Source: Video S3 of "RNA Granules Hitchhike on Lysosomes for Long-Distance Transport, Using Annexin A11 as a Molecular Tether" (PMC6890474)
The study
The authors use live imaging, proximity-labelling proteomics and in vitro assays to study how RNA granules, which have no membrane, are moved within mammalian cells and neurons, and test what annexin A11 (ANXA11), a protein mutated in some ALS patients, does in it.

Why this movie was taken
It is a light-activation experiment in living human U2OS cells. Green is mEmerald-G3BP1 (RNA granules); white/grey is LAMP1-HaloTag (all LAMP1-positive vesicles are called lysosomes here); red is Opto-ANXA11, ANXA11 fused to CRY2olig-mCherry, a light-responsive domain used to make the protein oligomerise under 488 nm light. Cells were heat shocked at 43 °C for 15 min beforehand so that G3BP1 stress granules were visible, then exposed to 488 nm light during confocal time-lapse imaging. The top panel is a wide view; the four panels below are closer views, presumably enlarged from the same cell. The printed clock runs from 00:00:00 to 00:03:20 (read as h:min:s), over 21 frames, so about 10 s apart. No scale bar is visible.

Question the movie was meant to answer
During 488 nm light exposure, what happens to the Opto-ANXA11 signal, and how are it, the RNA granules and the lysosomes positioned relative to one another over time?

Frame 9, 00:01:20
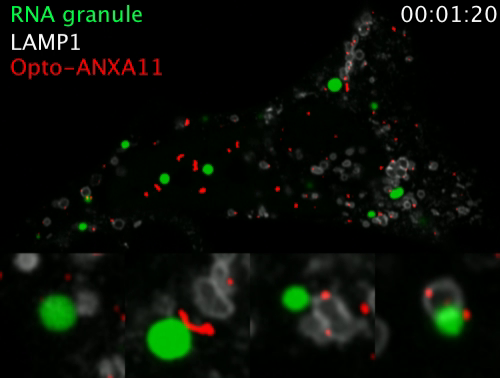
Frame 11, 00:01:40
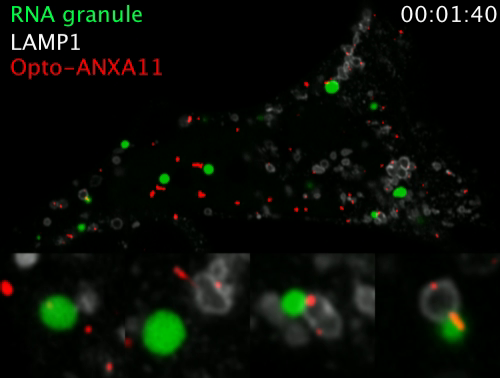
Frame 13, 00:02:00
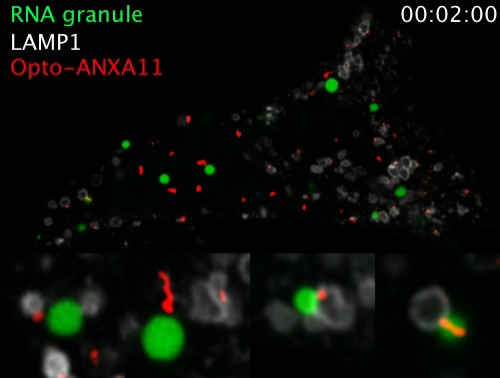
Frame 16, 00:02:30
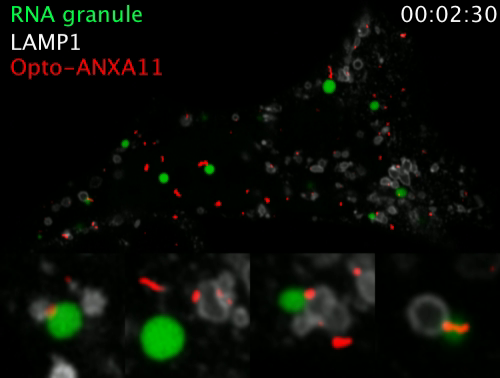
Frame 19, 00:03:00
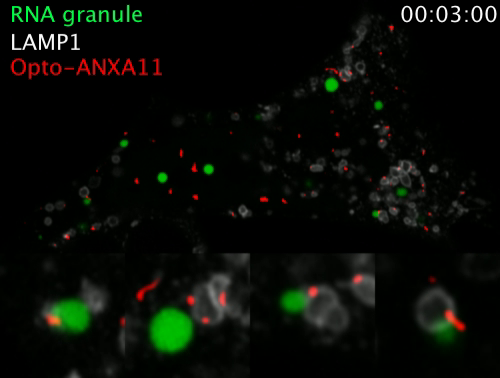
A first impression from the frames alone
Free Opto-ANXA11 forms long, flexible, filament-like assemblies instead of rounding up. Seen: a bent strand against the granule at 1:20 becomes a longer curved strand by 2:00 to 2:50, changes curvature between frames and never becomes spherical in the two minutes it is followed, while the nearby G3BP1 granule stays round. Inference: the assembly is gel-like or fibrous, grown by end-to-end sticking, or Opto-ANXA11 coats an unlabelled thin membrane or filament. A coat would make the shape a readout of ANXA11's membrane binding; a gel would bear on the ALS-related solidification question. Frames 10 s apart in one plane cannot fully prove that it is one continuous object.

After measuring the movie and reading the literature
A light-induced annexin A11 cluster forms a strand
In one light-activated cell, one cluster of annexin A11 away from lysosomes became a thin, bending strand for about two minutes instead of a round drop, but the movie cannot say whether annexin A11 or the light-sensitive tag fused to it gives the shape.

The tests that would decide this could not be run: the light tag alone at this resolution, bleaching along a strand, 3D imaging and organelle markers are all absent. What follows is one strand in one cell.

In the second of four enlarged views, red material appears as a compact blob, is next seen as two blobs in a line, then a rod, and by frame 9 a bent strand nearly 50 pixels long and about 7 wide. It is elongated in 12 of the 13 frames from 9 to 21 and about 46-50 pixels long in five of them. Its bend keeps changing, while the G3BP1 granule beside it stays circular (AR 1.01-1.09). A shorter rod in the fourth view holds about 31 x 9 pixels through eight frames. The strand is also visible in the wide view, so it is not made by the inset's resampling.

Several results go against the first reading. The strand does not keep growing; its projected length drops twice and its signal later falls. The inset runs three frames ahead of the wide view for frames 3-15, so the printed clock is wrong for it by about 30 s. The lysosome-free oval contains mostly short objects. Elongation is not special to free clusters: by the end about half of the larger detections near LAMP1 are elongated too.

I favour gel-like pieces that stick and do not relax, at about 60%. ANXA11 without the light tag fuses and rounds within seconds in the paper (Fig 3B). CRY2olig alone gives some non-round clusters in Figs 5A and S5A, so the tag may contribute. But tag-only clusters form slowly and none shown is as long, so the cause stays open.

A coat on an unlabelled tubule is the main rival, at about 25%. Rods in the oval would argue against it if the oval is nucleus, which its even haze and dark patches suggest, but round G3BP1 bodies there are unexpected and nothing marks the nucleus. A row of touching clusters remains possible because the red core is near saturation.

The paper calls the products puncta, clusters or droplets and reports no shape measurement that I found; its opto figures, all opened, show no comparable strand. It does show irregular gels of purified mutant protein. Filamentous ANXA11 inclusions in patients (PMC8186038) differ in scale, time and genotype, and no link is claimed.

The strand is real and, as far as I found, undescribed, but probably an ordinary property of light-crosslinked clusters.

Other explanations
1. Opto-ANXA11 coats an unlabelled thin membrane or filament (ER or endosomal tubule, microtubule): about 25%. For: ANXA11 binds membranes; G3BP1 granules lie among ER tubules and microtubules in mmc3; width is near resolution. Against: built from compact blobs and reorients. Free short rods also occur in the lysosome-free oval, which resembles nucleus (green about 4.5 against 2.3 in right-hand cytoplasm and 1.3 in a dark patch; LAMP1 in 0.55% of pixels against 12%). Against that identity: no nuclear stain, two round G3BP1 bodies inside it, and those rods are short, so they say little about the cytoplasmic strand.
2. Row of separate round clusters: about 10%. For: dips at f5, f17 and f18, saturation. Against: bends as one object over many frames.
3. Scan-motion or display artefact: about 3%. Against: same shapes in the separately resampled wide view; neighbours undistorted; panel-4 rod stable for 8 frames. Both views share the same raw scan, so a scan artefact is not excluded by resampling alone.
4. True amyloid-like ANXA11 fibre: about 2%. For: N-terminal domain fibrils in vitro (abstract of PMC10401653). Against: forms within tens of seconds; wild-type opto-clusters are gone after light off (Fig 4F).

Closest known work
Nearest opened paper: PMC6890474 (the source). Same construct and cells; droplets for WT, and irregular or spiculated gels for purified mutant ANXA11 (Fig 4C). Left as new: one long flexible strand of the WT opto fusion in a living cell.
PMC8186038 (opened by keyword): filamentous, skein-like and tube-shaped ANXA11 inclusions in patient neurons; fixed diseased tissue, mutation, different scale.
PMC11928461 (opened by keyword): ANXA11 condensate state coupled to lysosomal lipids; no opto strands found by keyword.
PMC9418249 (opened by keyword): CRY2olig-mRuby3 clusters in U2OS; no cluster-shape description found.
PMC10401653 and PMC11485244 (abstracts only): ANXA11 N-terminal fibrils in vitro; ANXA11-TDP-43 filaments in brain.
That light-induced condensates can be gel-like and non-round is from memory; searches 26, 27, 33 and 34 did not retrieve a paper to confirm it.

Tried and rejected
Continued growth after f9: not supported. Printed clock for panel 2: rejected, about 30 s ahead of the wide view in f3-f15. Free clusters elongated and lysosomal ones compact as a general rule: came out against, near-LAMP1 larger detections reach AR>1.8 in about 8/16. Oval as a field of filaments: not supported, short objects. Display-resampling artefact: rejected by the wide view. First wide-view statistics were contaminated by legend text and replaced by a check. Bead test by profile: inconclusive because of saturation. Timing of panel 1: failed. mmc3 and mmc6: no opto construct.

